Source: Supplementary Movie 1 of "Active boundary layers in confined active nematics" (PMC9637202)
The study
The authors confine a two-dimensional active nematic, a layer of aligned microtubule bundles driven by clusters of kinesin motors and ATP, and test how side walls affect its order and flow. It is a purified in vitro system with no cells: bovine brain tubulin and Drosophila kinesin-1 made in E. coli. Such layers contain points where alignment is lost, called defects: comet-like (+1/2) and trefoil-like (-1/2).

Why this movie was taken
It is the basic recording in a ring-shaped channel, chosen because it has no ends. The layer forms at a water/silicone oil interface and a 3D-printed polymer grid is then set on it; filaments tend to lie parallel to the walls. The channel is about 200 µm wide. Single greyscale panel, laser scanning confocal fluorescence, 10x objective: 3% of the tubulin carries Alexa 647, so bright means more filaments and dark means few or none. The black centre and surround lie outside the channel. The printed clock runs from 0.0 to 300.0 (seconds, from the paper). Scale bar 100 µm.

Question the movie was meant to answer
How do the filaments and defects behave over time near the inner and outer walls, compared with the middle of the channel?

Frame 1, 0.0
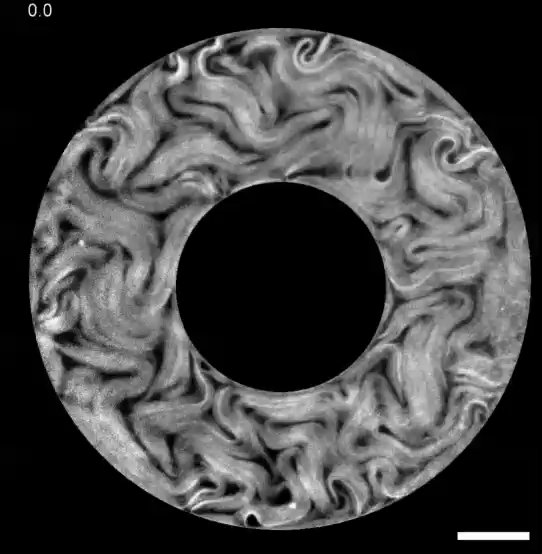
Each kinesin cluster grips neighbouring microtubules and, burning ATP, walks toward their plus ends. Where neighbours point in opposite directions, this slides them apart. In related preparations a depleting polymer holds the filaments in bundles, so sliding makes the bundles lengthen, buckle and fold. Sharp folds open into pairs of defects: the comet-like +1/2 is driven forward by the stress of its own bent filaments, while the trefoil-like -1/2 has no self-propulsion and is carried by the flow. The ring supplies two walls that favour parallel filaments and no ends, so the experiment can ask whether the walls merely align the layer or also change where defects form and go.

The layer is already in a state that looks like well-developed active turbulence. Bundles are folded into hairpins across the channel, and filament-poor gaps mark where folding has torn the alignment. Wall order is only partial: filaments run along the outer wall at lower left and the inner wall at the bottom, but elsewhere bundles meet the walls at steep angles, and tight, filament-dense curls crowd parts of the outer wall. In the close-up, a thin strip hugs the inner wall while a bundle splits away from it, leaving a three-cornered void, probably a -1/2 defect. Motion cannot be judged yet.

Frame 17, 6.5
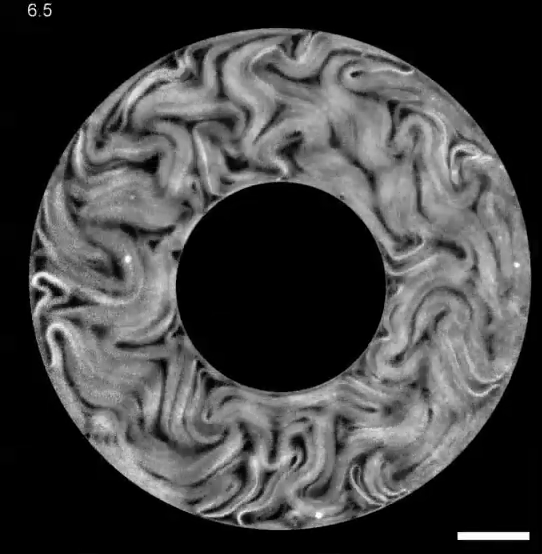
The layer is actively turbulent: motors extend the bundles faster than they can stay straight, so the layer keeps folding. Beside the upper-left inner wall, a gently arched bundle kinks by 1.5 s, rises into a sharp arch by 3.0 s and becomes a steep fold by 5.0 s. A filament-dense strand on its inner side lengthens into the channel while its foot stays at the wall. This fits extensile buckling, with the wall probably resisting spread at that end.

The three-cornered void there stays close to the wall for about 3 s, supporting a -1/2 defect, then gives way to several small gaps. At the outer wall, dense curls at left sharpen into two hairpins, while others at upper left are drawn out along the wall. The two left hairpins rise from dense strands already lying at the wall, so bundles lengthening along it probably buckle there. A bright speck at left, presumably carried by the flow, moves about 10 µm/s; one near the bottom outer wall about 6, too few to establish wall drag.

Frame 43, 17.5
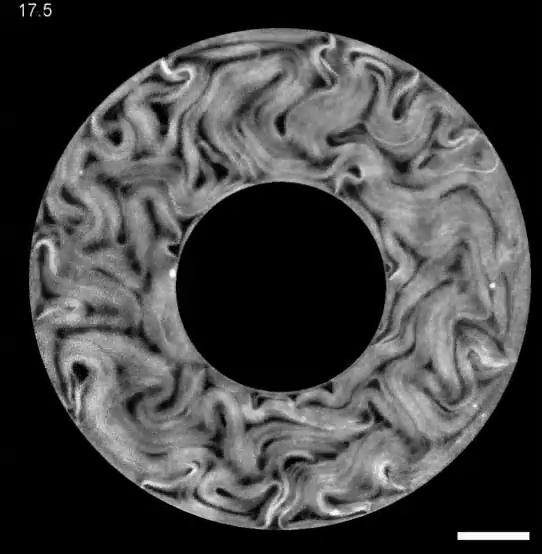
The layer is recycling its folds within seconds while keeping the same overall turbulence, as expected if ATP-driven sliding keeps re-extending the bundles. Beside the upper-left inner wall, the steep fold is gone by 10.0 s. A hairpin with a filament-poor core, probably a +1/2 defect, stands there at 11.5 to 13.0 s; by 15.5 s broad arcs replace it, and at 17.5 s a bundle lies along the wall with three-cornered gaps where its neighbours splay away.

At the outer wall, the feet of the two left hairpins slide together: both hairpins are drawn out into fine strands by 10.0 s, and the strands leave from one point on the wall by 13.3 s. Bundles lengthening along the wall probably push such feet together and escape inward there. At lower left a curl stays near the wall from about 11.5 s and has opened around a void by 17.5 s, and a notch at upper left becomes a bright hook.

Beneath the folding, the mid-channel layer drifts counterclockwise at about 4.5 µm/s on average. The left speck slows from about 10 to 4 µm/s as it nears the inner wall, consistent with the wall blocking flow toward it, though one speck cannot prove that.

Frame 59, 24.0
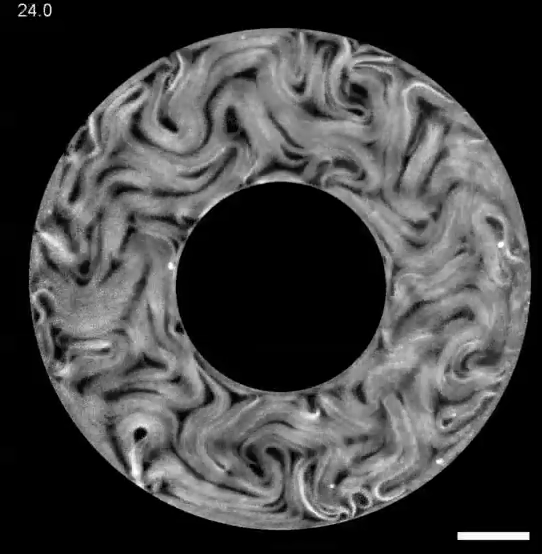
The outer wall is now acting as a source of defects. At lower left, a filament-dense strand lies along the wall at 18.0 s and stands up as a tight hairpin by 20.0 s. Its filament-poor core then widens and travels roughly 50 µm into the channel by 24.0 s, trailing a dense stalk still rooted at the wall. The rounded head and trailing stalk fit a +1/2 defect, which in an extensile nematic is propelled head-first, here away from the wall. The wall probably blocks outward buckling, so lengthening bundles can only fold inward. The foot of the stalk, where wall-parallel bundles on both sides turn inward, is probably the -1/2 partner, held at the wall; a three-cornered gap beside it at 20.0 to 21.5 s may be another -1/2 defect.

The void in the neighbouring curl closes by 21.5 s, so not every wall curl launches a defect. Mid-channel bundles nearby refold into zigzags around a three-cornered gap. The left speck, now at the inner wall, creeps at only about 2 to 3 µm/s, suggesting drag or sticking.

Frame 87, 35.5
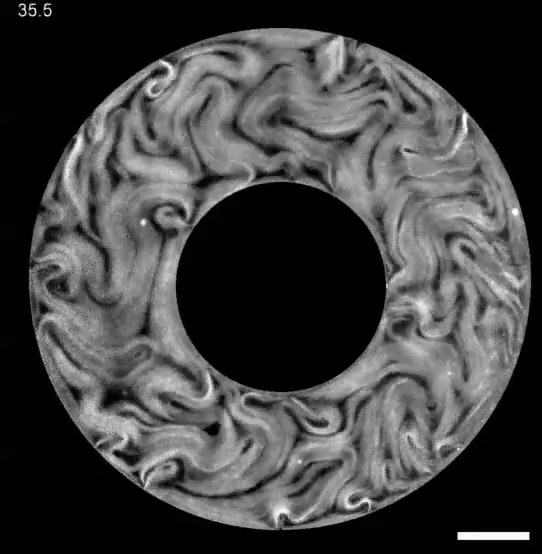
Both walls now supply defects. At lower left, a small gap against the inner wall at 24.0 s becomes a hairpin with a filament-poor core by 28.0 s. The core, probably a +1/2 defect, reaches about 70 µm into the channel by 31.5 s at roughly 15 µm/s, then flattens into a slit and is gone by 35.5 s. A smaller hairpin rises from the top of the inner wall between 28.0 and 31.5 s, so outward curvature is not required.

The outer-wall site noted earlier fires again. Its first core collapses by 26.5 s, but the dense foot stays on the wall; a second core opens by 30.0 s and moves inward, and another curl stands there at 35.5 s. Bundles gathering at the foot probably keep lengthening and buckling, so the wall-held -1/2 outlasts each +1/2 it sends off.

Between such sites, a bundle stays aligned along the left inner wall from about 26.5 s, so order and defect production coexist. The left speck was not stuck: it slides along this wall at about 7 to 8 µm/s, then leaves.

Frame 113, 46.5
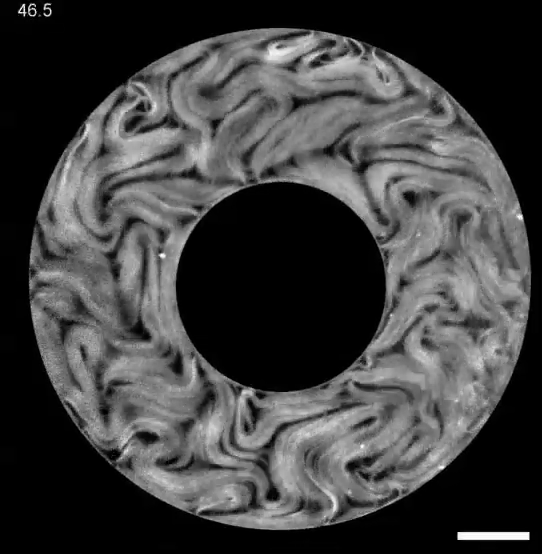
Wall folds keep escaping into the channel, and their roots prove mobile. At lower left, an outer-wall curl stretches into a long hairpin by 37.5 s; its filament-poor core, probably a +1/2 defect, moves about 60 µm by 40.0 s, and a tight curl is back at the wall by 45.0 s. From the facing inner wall, a filament-dense fold advances roughly 100 µm by 40.0 s. Bundles there then kink into chevrons, probably compressed between opposing folds.

The lower-left foot slides some 50 to 60 µm clockwise along the wall by 45.0 s. The bottom and upper-left outer-wall folds shift counterclockwise at about 5 µm/s. The layer as a whole is also circulating counterclockwise, at about 8 µm/s mid-channel on average, so two folds move with the current and one against it. Lengthening of the bundles between feet probably moves them as much as the current does.

The aligned left inner-wall band persists, yet a notch at its lower end from about 40.0 s becomes an upright strand by 46.5 s, so alignment may be what buckles next. Mid-channel bundles near the top instead form broad, gently bent sheets.

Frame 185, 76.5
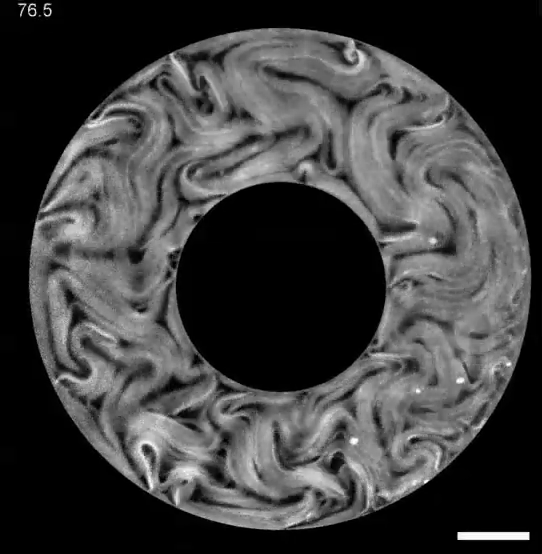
The layer is circulating as well as folding. Mid-channel material moves counterclockwise at about 5 µm/s on average, and one particle at lower right is carried some 150 µm that way between about 49 and 74 s. Why one sense wins is not shown; the walls are fixed, so the drive may be uneven active stress or flow in the fluid around the layer.

The aligned inner-wall band on the left has failed as suspected: it still lies along the wall at 51.5 s, but by 56.5 s strands stand off it into the channel, and by 76.5 s three-cornered gaps, probably -1/2 defects, line the wall there. Sliding motors probably keep lengthening bundles the wall confines.

Other tracers move mainly across the channel. The left speck barely moves until 51.5 s, peaks near 14 µm/s mid-channel, then slows at the outer wall, as expected where the wall blocks flow toward it.

At the upper-left outer wall, two dense feet about 110 µm apart at 59 s slide together and meet by 70 s. Lengthening of neighbouring aligned bundles probably pushes them. The lower-left foot also persists, bearing hairpins at 56.5, 66.5 and 76.5 s.

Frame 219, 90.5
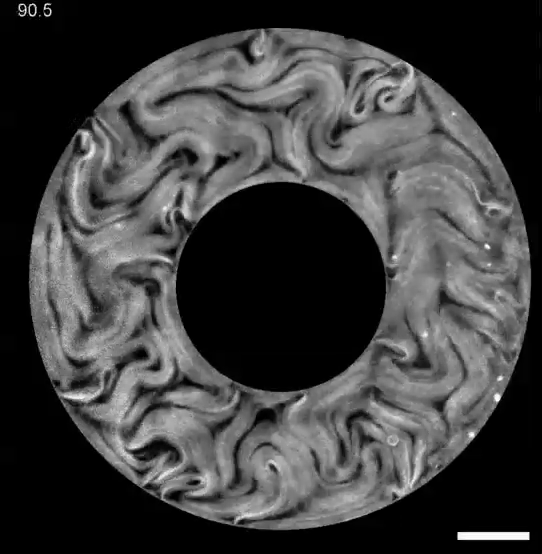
The walls hold alignment and folding side by side. Along the left inner wall, long bundles lie parallel to part of the formerly gap-lined stretch by 83.0 s. At its upper end a fold has stood on the wall since about 80.0 s, and it is still there, thinner and denser, at 90.5 s. The repair is therefore local: bundles align beside a foot rather than replacing it.

Leaving the wall zone is not assured. The lower-left outer-wall hairpin lengthens, and its core, probably a +1/2 defect, moves about 70 µm by 81.5 s at roughly 15 µm/s, but nearly parallel to the wall, before flattening. A second core opening there by 86.5 s breaks into several gaps without escaping. At the bottom, by contrast, a hairpin's core advances inward at a similar speed from 88.0 s, trailing its stalk. Self-propulsion follows the hairpin's axis, so its tilt probably decides the outcome.

On the right, a bright particle drifts outward, then follows the outer wall at about 5 to 7 µm/s: the wall blocks flow toward it but permits sliding along it. Mid-channel, the net counterclockwise drift has eased to about 3 µm/s.

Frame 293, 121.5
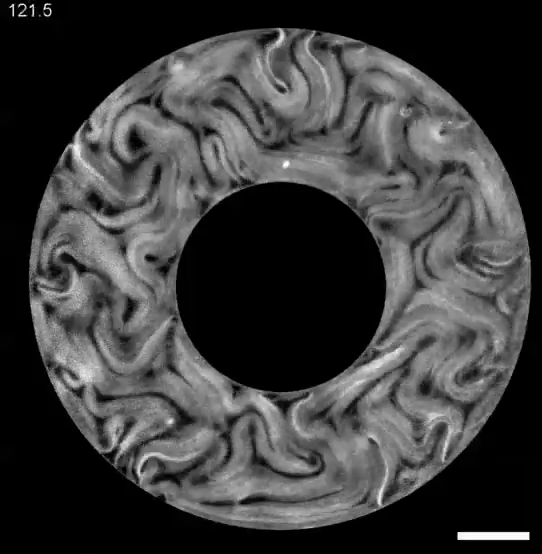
The outer wall clears by sliding its folds together. The bottom stretch carries dense curls at 95.5 to 106.5 s. Two of their feet meet by about 103 s, and the joined foot then slides clockwise into the long-lived lower-left foot by about 115 s, leaving long wall-parallel bundles behind it at 116.5 to 121.5 s. Bundles lengthening along the wall probably push such feet together, so an aligned stretch grows as a fold departs along the wall.

The lower-left inner wall also switches: it is lined by bundles at 95.5 s, met by strands at steep angles nearby at 106.5 to 111.5 s, and covered by a thick parallel bundle at 116.5 s, whose lower end is already folding away by 121.5 s.

Some sources last far longer than a fold. At the left outer wall, a dense curl stays within about 50 µm from 101.5 to 121.5 s, taking hairpin and hook forms. At the top, a dense stalk rooted at the wall ends in a filament-poor core about 80 µm inward, probably a +1/2 defect. Dense feet are more numerous outside, but that wall is over twice as long. Net circulation is again strong, about 5 µm/s counterclockwise.

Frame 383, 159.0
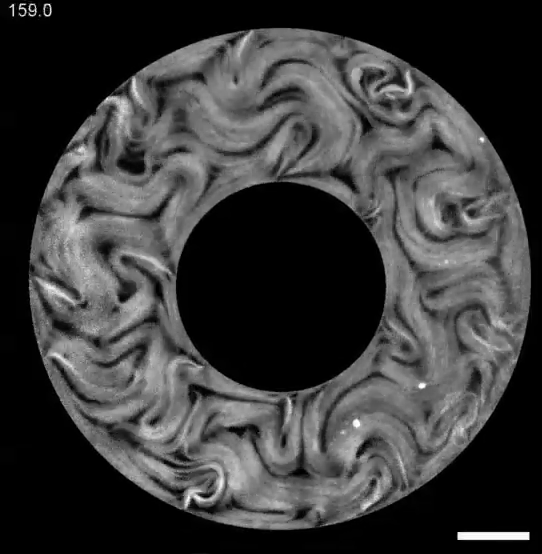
The layer loses its net circulation: the counterclockwise drift fades near 125 s, and the average over this interval is close to zero, while folding continues at the same speed. Turbulence therefore does not depend on that current.

Wall feet outlive the folds they produce. At the left outer wall several nested folds converge on one wall point by 153.0 s. At lower left a single dense foot persists while sliding roughly 70 µm along the wall. Aligned stretches are what buckle anew. The bottom outer stretch holds until about 128.0 s, but a small foot appears by 131 s and a dense hairpin stands there by 153.0 s. At the top, a long smooth outer-wall arch at 154.0 s notches by 156 s and becomes a rooted stalk by 157.5 s, supporting buckling under lengthening.

The inner wall also feeds the channel. What appears to be one bright particle slides along its top at about 8 µm/s, lifts off beside a hooked fold at 134.0 s, reaches about 12 µm/s mid-channel and is at the outer wall by 146.5 s. A small curl at the top of this wall at 153.0 s becomes a hairpin about 80 µm tall by 159.0 s, probably a +1/2 defect.

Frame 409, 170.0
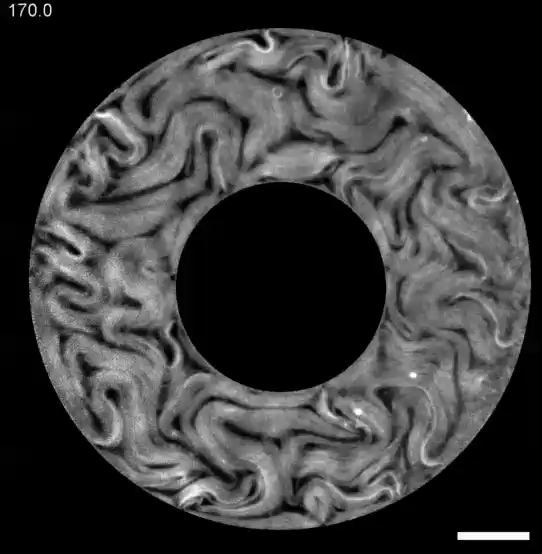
The inner wall goes through both states within this interval. The hairpin at its top flattens, and by 165.0 s a thick bundle lies along that stretch. Farther along at upper left, small gaps and a curl appear against the wall at 166.5 s; the curl grows into a hairpin about 80 µm tall by 170.0 s, its filament-poor core probably a +1/2 defect, while the bundle just below it stays aligned. Failure is therefore local, probably where a lengthening bundle is least supported by its neighbours.

The outer wall shows the same switching: at upper right a tight coil is drawn out and replaced by wall-parallel bundles, while fresh curls form at the top. The upper-left site carries dense folds throughout, extending the case for lasting sources.

Two particles well inside the lower-right channel end only about 20 µm from where they began, one moving outward until about 163 s and then reversing. Net circulation is weak here, under 2 µm/s, so tracers mostly follow local folds.

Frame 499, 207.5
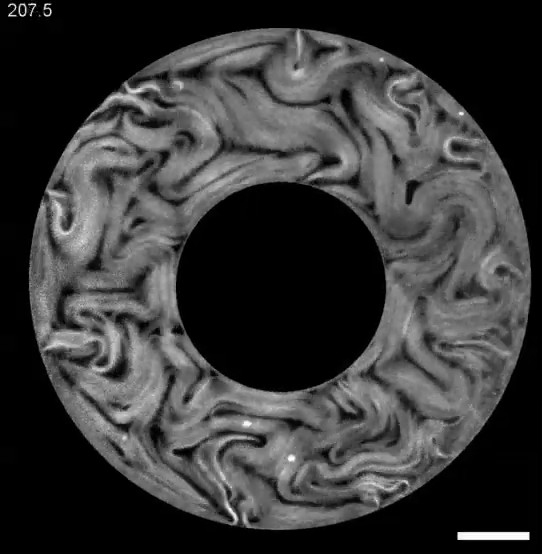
The outer wall now shows its feet moving and merging. At lower left, dense curls persist until 195.0 s, when two feet stand about 75 to 95 µm apart. They slide together by 200.0 s. A further foot that appears near the bottom at about 198 s closes on them, and by 205.8 s two tall hairpins rise from a single point on the wall. By 207.5 s their strands twist into one stalk, with another small foot about 15 µm away. The feet have moved counterclockwise toward the bottom, leaving smooth wall-parallel bundles along some 300 µm of the lower-left wall. Lengthening of those bundles probably pushes the feet together.

The stalk at the top shows what such a foot is: wall-parallel bundles on both sides turn into it, as around a wall-bound -1/2 defect, while its rounded head about 50 µm inward is probably the +1/2.

The upper-left inner wall bears a small curl at 188.0 s but is lined by long bundles at 207.5 s. Net circulation has reversed since about 175 s: mid-channel material now drifts clockwise at about 2 µm/s, so neither sense is built into the ring.

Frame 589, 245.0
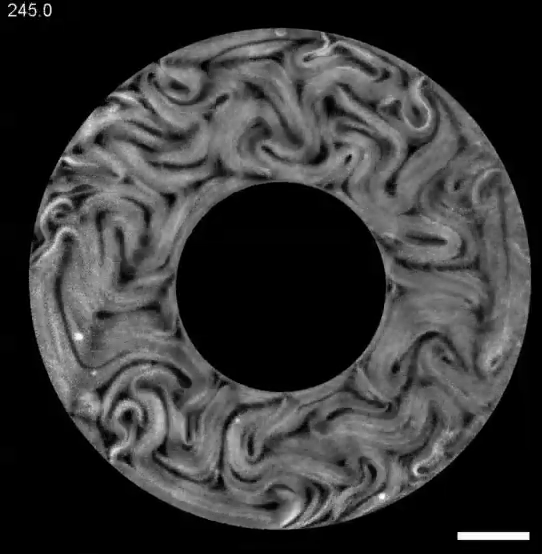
The outer wall reloads its defect sources quickly. At lower left, the stretch of wall-parallel bundles seen at 207.5 s bears a curl by 210.0 s, a dense hook by 213.0 s, an upright hairpin with a filament-poor core, probably a +1/2 defect, by 226.5 s, and folds through 245.0 s, all rooted within roughly 40 µm. This strongly supports aligned bundles lengthening until they buckle.

At the bottom, the small foot beside the merged stalk joins it by about 209 s, and one dense hairpin stands there by 213.0 s; folds recur near there afterwards. What appears to be the left foot slides up the wall by about 120 µm, leaving a long aligned bundle behind. Foot motion and foot merging thus open new stretches, where new feet then form.

A bright particle travels some 260 µm clockwise from the bottom to the left, fastest at about 14 µm/s near the end. It is not alone: a second near the upper-left inner wall also goes clockwise, and the layer as a whole drifts that way at about 2 µm/s mid-channel. The inner wall stays mixed: lined at upper left, with a long hairpin on the right at 245.0 s.

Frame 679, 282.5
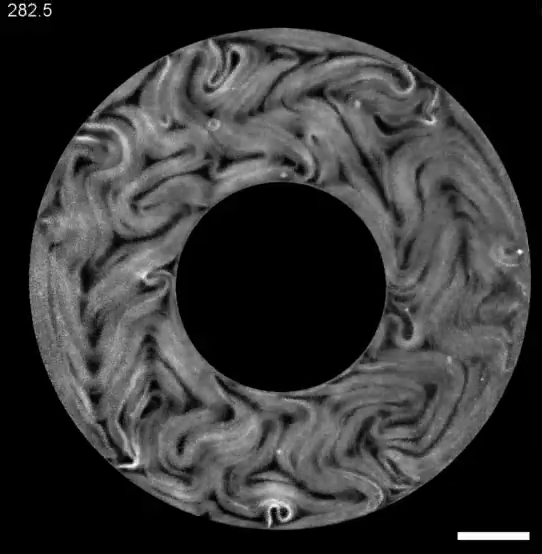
The layer keeps cycling between alignment and folding, with no net settling after more than four minutes, so motor sliding still refolds the filaments. At upper left, bundles line roughly 180 µm of outer wall from 257.5 to 276.5 s, flanked by dense folds. By 282.5 s a dense stalk stands within that stretch and a hairpin beside its upper end, again consistent with aligned bundles lengthening until they buckle.

The left outer wall clears instead: its aligned sheets bear a curl at 263.0 s and folds by 270.0 s, but long bundles line it again at 282.5 s. The curl's foot does not dissolve; it slides counterclockwise some 150 µm and meets the lower-left feet by about 282 s. Aligned bundles lengthening behind it probably push it away.

The upper-left inner wall forms a dense hairpin by 257.5 s, is lined by 270.0 s, then feeds a tongue into the channel by 282.5 s. Mid-channel bundles at lower left instead stack into chevrons, probably sheets buckling together. The left particle slows from about 7 µm/s to nearly rest on reaching the outer wall.

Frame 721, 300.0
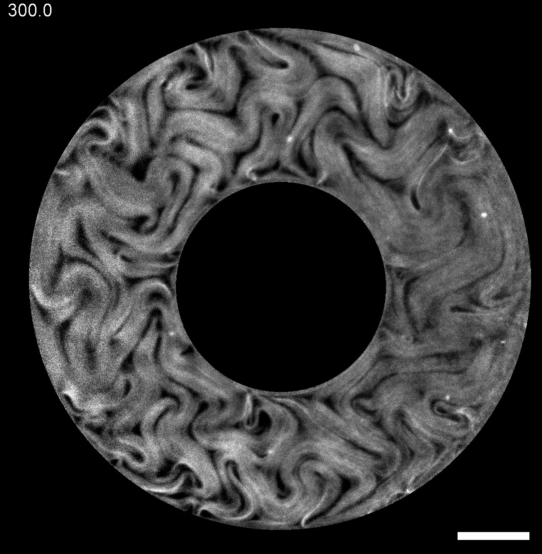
After five minutes the layer is still turbulent, as expected if the motors keep lengthening bundles faster than the walls can hold them straight. At the upper-left outer wall, a dense stalk ends in a filament-poor core, probably a +1/2 defect. The core advances into the channel at very roughly 20 µm/s from 294.0 to 296.5 s, ending about 110 µm from the foot, which slides along the wall. By 300.0 s this stalk has dissolved, while new curls stand at the wall nearby.

The facing inner wall runs the cycle in reverse: a hairpin stands off it at 288.0 s, lies down toward it by 294.0 s, and a thick bundle lines the wall by 296.5 s. The left outer wall is lined until 291.5 s but carries a dense foot below an arch at 300.0 s.

On the right, a particle beside an outer-wall curl moves some 80 µm inward, then turns back outward, so wall folds probably exchange material with mid-channel. Both walls thus align filaments and shed defects; mid-channel also folds, and only defect counts could show how much the walls dominate.

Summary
Kinesin clusters burn ATP to slide oppositely pointing microtubules apart, so bundles lengthen, buckle and fold into +1/2 and -1/2 defects. The layer was already turbulent at 0.0 s and folded at the same speed until 300.0 s, about 10 µm/s mid-channel. Beneath this, the whole layer circulated: counterclockwise at about 5 µm/s mid-channel until about 125 s, hardly at all to 175 s, then clockwise at about 2 µm/s until about 275 s. The average current was fastest mid-channel and slow beside both walls.

Both walls carry aligned stretches separated by dense feet. New feet appear where aligned bundles buckle, as at the top outer wall (154.0 to 157.5 s) and lower left (207.5 to 226.5 s). Filament-poor cores, probably +1/2 defects, often move inward at about 15 µm/s, although some flatten or run along the wall. Feet stay on the wall, slide and merge: at left by 13.3 s, upper left by 70 s, and near the bottom by 115 and 206 s. Continued lengthening against a barrier that allows only inward folding probably drives this cycle; the movie does not measure stress.

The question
The movie answers it largely for filaments and partly for defects. Wall-parallel order is strongest within about 20 µm of either wall, similar at both, and lost by about 50 µm, so each wall has a thin boundary layer. Along it, bundles flow toward each foot from both sides and turn inward there. A foot has the form of a -1/2 defect held at the wall, while the rounded +1/2 head tends to leave (18.0 to 24.0 and 294.0 to 296.5 s). A flat-wall close-up from the same study shows the same buckling. Roughly ten feet stand on the outer wall and five on the shorter inner wall, a similar spacing of about 160 to 220 µm, so curvature matters little. Mid-channel bundles also fold, into broader bends or chevrons without lasting feet. This suggests that walls gather negative defects and feed positive ones inward. Showing an excess needs counts that resolve the narrow feet; a coarse director map could not.

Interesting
Feet keep merging, yet new ones form between them, so their number stays limited. Like-signed defects normally repel in the bulk, so growth of the aligned bundles probably overcomes this at the wall. Some feet last minutes: one at the upper-left outer wall can be followed from about 25 s to the end. Measuring foot births, mergers and spacing at different ATP levels would test whether active stress sets the spacing.

The circulation reverses without any visible change in folding. In channel simulations, unidirectional flow belongs to weaker activity than turbulence (PMC5440851), so its presence here is unexpected. It may be a slow collective mode of the layer, or flow in the surrounding fluid; the movie cannot separate these. I am confident of the motion, not its cause. Longer recordings, tracers in the fluid above and below, and repeats would help.

Feet are unusually filament-dense. Converging wall flow may compact filaments there, and trapped material may promote the next fold. Sparse single-filament labelling would measure trapping. The smoother right side is lower in contrast throughout the movie while moving almost as fast, so focus is likelier than lower activity; rotating the sample would test this.

